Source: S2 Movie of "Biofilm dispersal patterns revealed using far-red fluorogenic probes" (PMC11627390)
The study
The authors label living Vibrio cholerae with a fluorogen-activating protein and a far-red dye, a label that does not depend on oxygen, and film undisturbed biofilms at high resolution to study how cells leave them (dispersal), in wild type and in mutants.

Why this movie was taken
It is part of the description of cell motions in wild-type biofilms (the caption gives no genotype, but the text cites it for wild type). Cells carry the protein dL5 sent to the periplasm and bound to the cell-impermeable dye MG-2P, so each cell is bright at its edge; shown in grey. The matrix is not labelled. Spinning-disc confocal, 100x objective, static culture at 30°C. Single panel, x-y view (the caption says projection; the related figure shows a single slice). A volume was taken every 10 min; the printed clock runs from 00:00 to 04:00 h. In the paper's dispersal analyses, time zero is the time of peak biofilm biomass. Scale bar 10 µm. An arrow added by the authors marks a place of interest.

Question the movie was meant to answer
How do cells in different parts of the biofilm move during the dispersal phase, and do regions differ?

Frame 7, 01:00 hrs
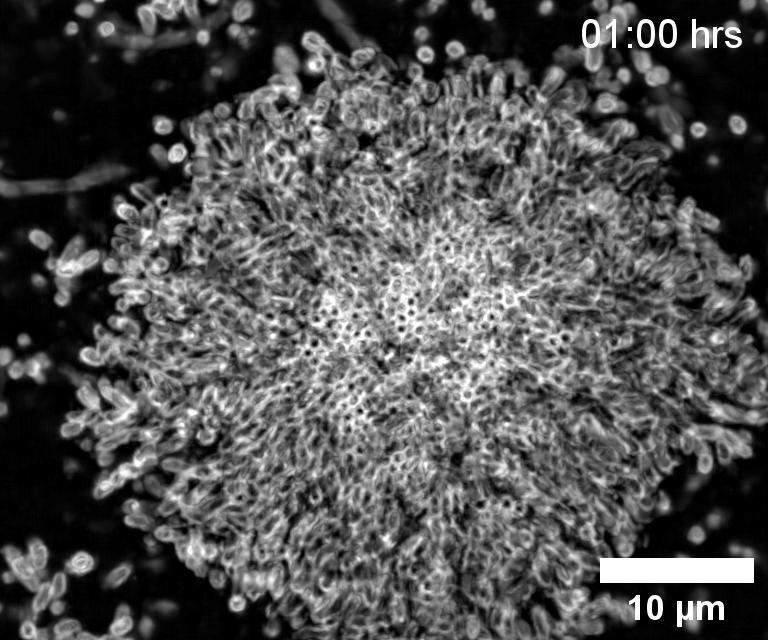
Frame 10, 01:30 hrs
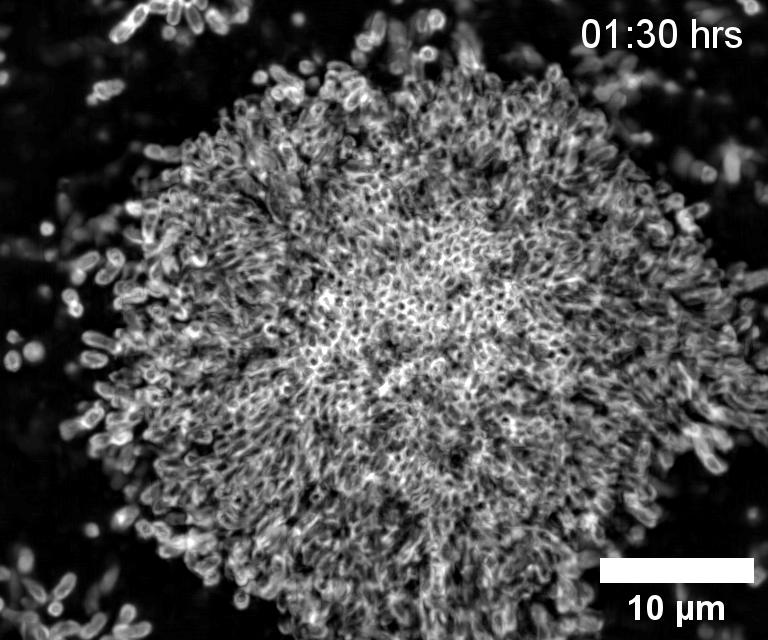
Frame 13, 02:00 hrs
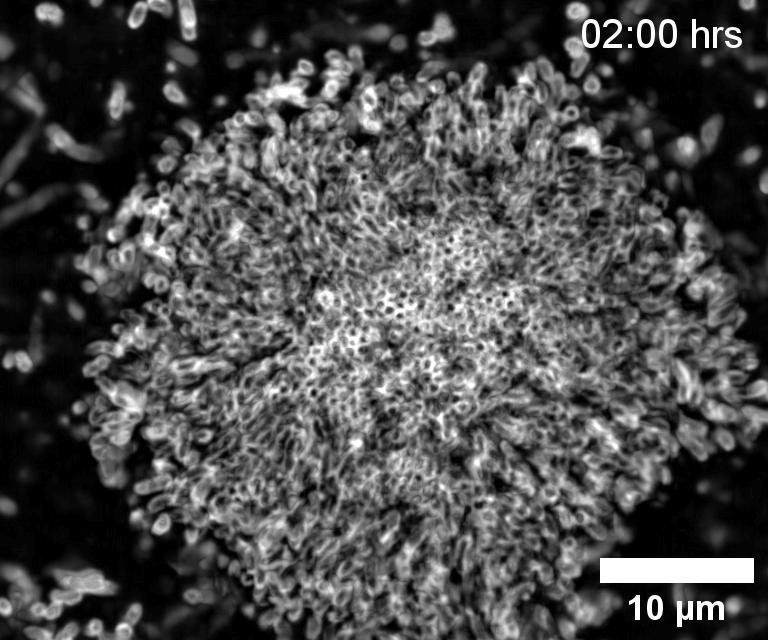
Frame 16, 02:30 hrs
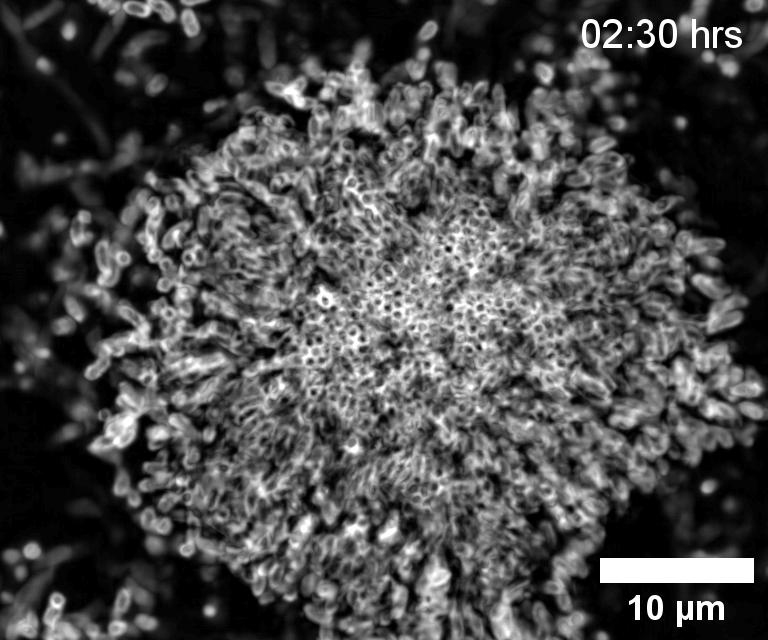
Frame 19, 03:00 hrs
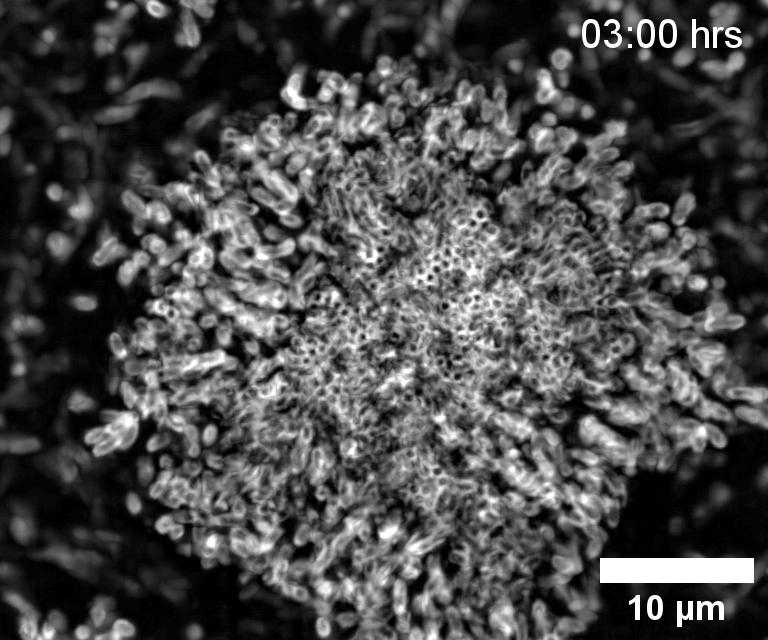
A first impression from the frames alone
Edge loss starts while the interior still expands; interior motion reverses about 1.5 h later. Seen/measured in the notes: the footprint peaks near 01:00. Interior cells keep moving outward until about 02:00-02:30, then move coherently inward by about 5% in area by 04:00. Inference: cell loss at the rim and the mechanical reversal of the interior are two separately timed processes. The interior may first run out of growth or matrix swelling pressure and then relax, so inward motion is not simply the start of dispersal. The inward motion itself recurs in the companion movies, so the lag is the newer part. Sinking or tilting through the slice could mimic some of it.

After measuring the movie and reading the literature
Biofilm core still expands while edge disperses
In one filmed cholera biofilm, and in one film each of three mutants, the inside keeps spreading outward for some time after the outline has stopped growing and only then shrinks slightly; why it turns was not tested.

What could not be tested comes first. There are no 3D volumes, no matrix stain, no perturbation and only one wild-type biofilm, so the cause of the turn is untested.

A Vibrio cholerae biofilm grows by pushing cells outward and disperses by losing them, first at its periphery. The source paper adds that remaining cells then move inward, filling space left by departed cells. The first reader's point was timing: the outline stops growing well before the interior turns inward.

The timing is real in this movie. Only 25 frames are unique. With tracking that recovered an imposed scaling, the interior expands by 2.3% area per 10 min at the start, slows steadily, stops at 140-150 min and shrinks by nearly 6% by 04:00. The outline peaks at 60 min on the whole frame, but as a plateau of 30-110 min on unclipped sectors. The lag is loosely 1.5 h.

A lag appears, as point estimates, in 4 of 4 distinct biofilms with RbmA, one per strain: wild type; ΔrbmB, outline peak 70 and reversal 123 min (CI 86-135); ΔcheY, 130-140 and 277; ΔlapG, 140-160 at three of four thresholds and 267 (CI 178-278). ΔrbmA shows no clear reversal, with poor late tracking. S1 is not a second wild type: its residual motions match S2 in time, so the two are very probably slices of one biofilm.

The inference of two separately timed processes goes too far. When the outline is largest, material expansion balances edge loss, so any loss means the interior is still expanding. A lag follows without a second trigger. What stands is that inward motion does not begin when the outline stops growing.

Order of reversal is less general. In wild type, outer rings turn at about 70-120 min and the inner 14 µm near 145, with no ordering inside it; in x-z, z 20-26 µm turns before 8-14 µm, while the lowest and highest bands are too uncertain. ΔrbmB agrees, ΔlapG is unclear and ΔcheY is opposite. No travelling front is claimed beyond this biofilm.

Sinking occurs, but lateral contraction is seen directly in x-z. Decaying growth plus loss of cell support is the likeliest reading, not a shown one.

The figures opened (2, 3, 4) give phase averages, not this time course. The authors' 3D velocity fields, resolved in time and radius for five wild-type biofilms, would decide it.

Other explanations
(1) Two independently timed processes: growth or swelling pressure ends, then recoil. For: inward motion is clearly not simultaneous with the end of outline growth, and in ΔcheY the core turns first, which fits a core-driven change better than loss of outer support. Against: the lag follows from kinematics, decay is gradual, and S2 turns outside first. PMC5569112: hyperosmotic shock barely changed submerged RbmA-containing biofilms but shrank ΔrbmA ones; other strain and condition. About 25%.

(2) Sinking or tilt alone. For: downward motion is real in S1 x-z, about -0.05 to -0.19 µm per 10 min above z 8 µm. Against: lateral strain is directly negative there, about -0.9% per 10 min in upper layers, and sinking of outward-splayed rods would look outward at a fixed slice (geometric inference, not simulated). About 6%.

(3) Drift, focus or tracking artefact. Against: translation is fitted out, the imposed-scale test passes, NCC 0.75-0.80, and S1 strain returns to near zero after 300 min. About 3%.

(4) Footprint timing set by clipping and threshold. For: broad peak, bottom and right edges clipped; ΔcheY also fills its field. Against: the upper bound of the S2 peak (110 min) precedes inner-ring reversal (CIs 138 min onward, 10-min step). About 6%.

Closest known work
Nearest, opened: PMC11627390 (source). Same: outward growth then inward compression, peripheral loss first, cell-support explanation. Left as new: the time course of strain in single movies, the lag after outline peak (4 of 4 distinct RbmA-containing biofilms), and the spatial order of reversal in one wild-type biofilm.

PMC5569112, opened by keyword. Same: osmotic swelling aids V. cholerae biofilm expansion; RbmA scaffold limits matrix shrinkage. Differs: imposed shock, constitutive biofilm former, no dispersal dynamics in passages read.

Not opened, abstract openings only: PMC7768729 (dispersal mutant screen), PMC11695861 (cell-matrix interactions and dispersal), PMC4511412 (model of growth with quorum-sensing detachment). Overlap in these cannot be excluded. Three searches only.

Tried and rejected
- S1 as an independent wild-type replicate: rejected. Residual velocity fields, radial profile removed, correlate at the same time point (r 0.135 at lag 0; 0.06 at ±1 frame; up to 0.044 at larger lags; 0.003 after 180° rotation), and at the main offsets 13-16 of 24 frame pairs pick the same time (10-12 at neighbouring offsets) (also 29). Direct image matching failed at cell scale, so identity is inferred, fitting a different z slice.
- A general outside-in front: not kept, because ΔcheY is opposite.
- Drift and scaling artefact: rejected. Sinking alone: rejected by x-z lateral strain.
- Core cell spacing from Fourier power: inconclusive, confounded by texture and focus.
- First mutant script gave no output; rerun.
- Footprint and mean brightness as biovolume: not accepted, because of contrast scaling and clipping.
- Fig 3A as frames of S1: compared by eye, not resolved.

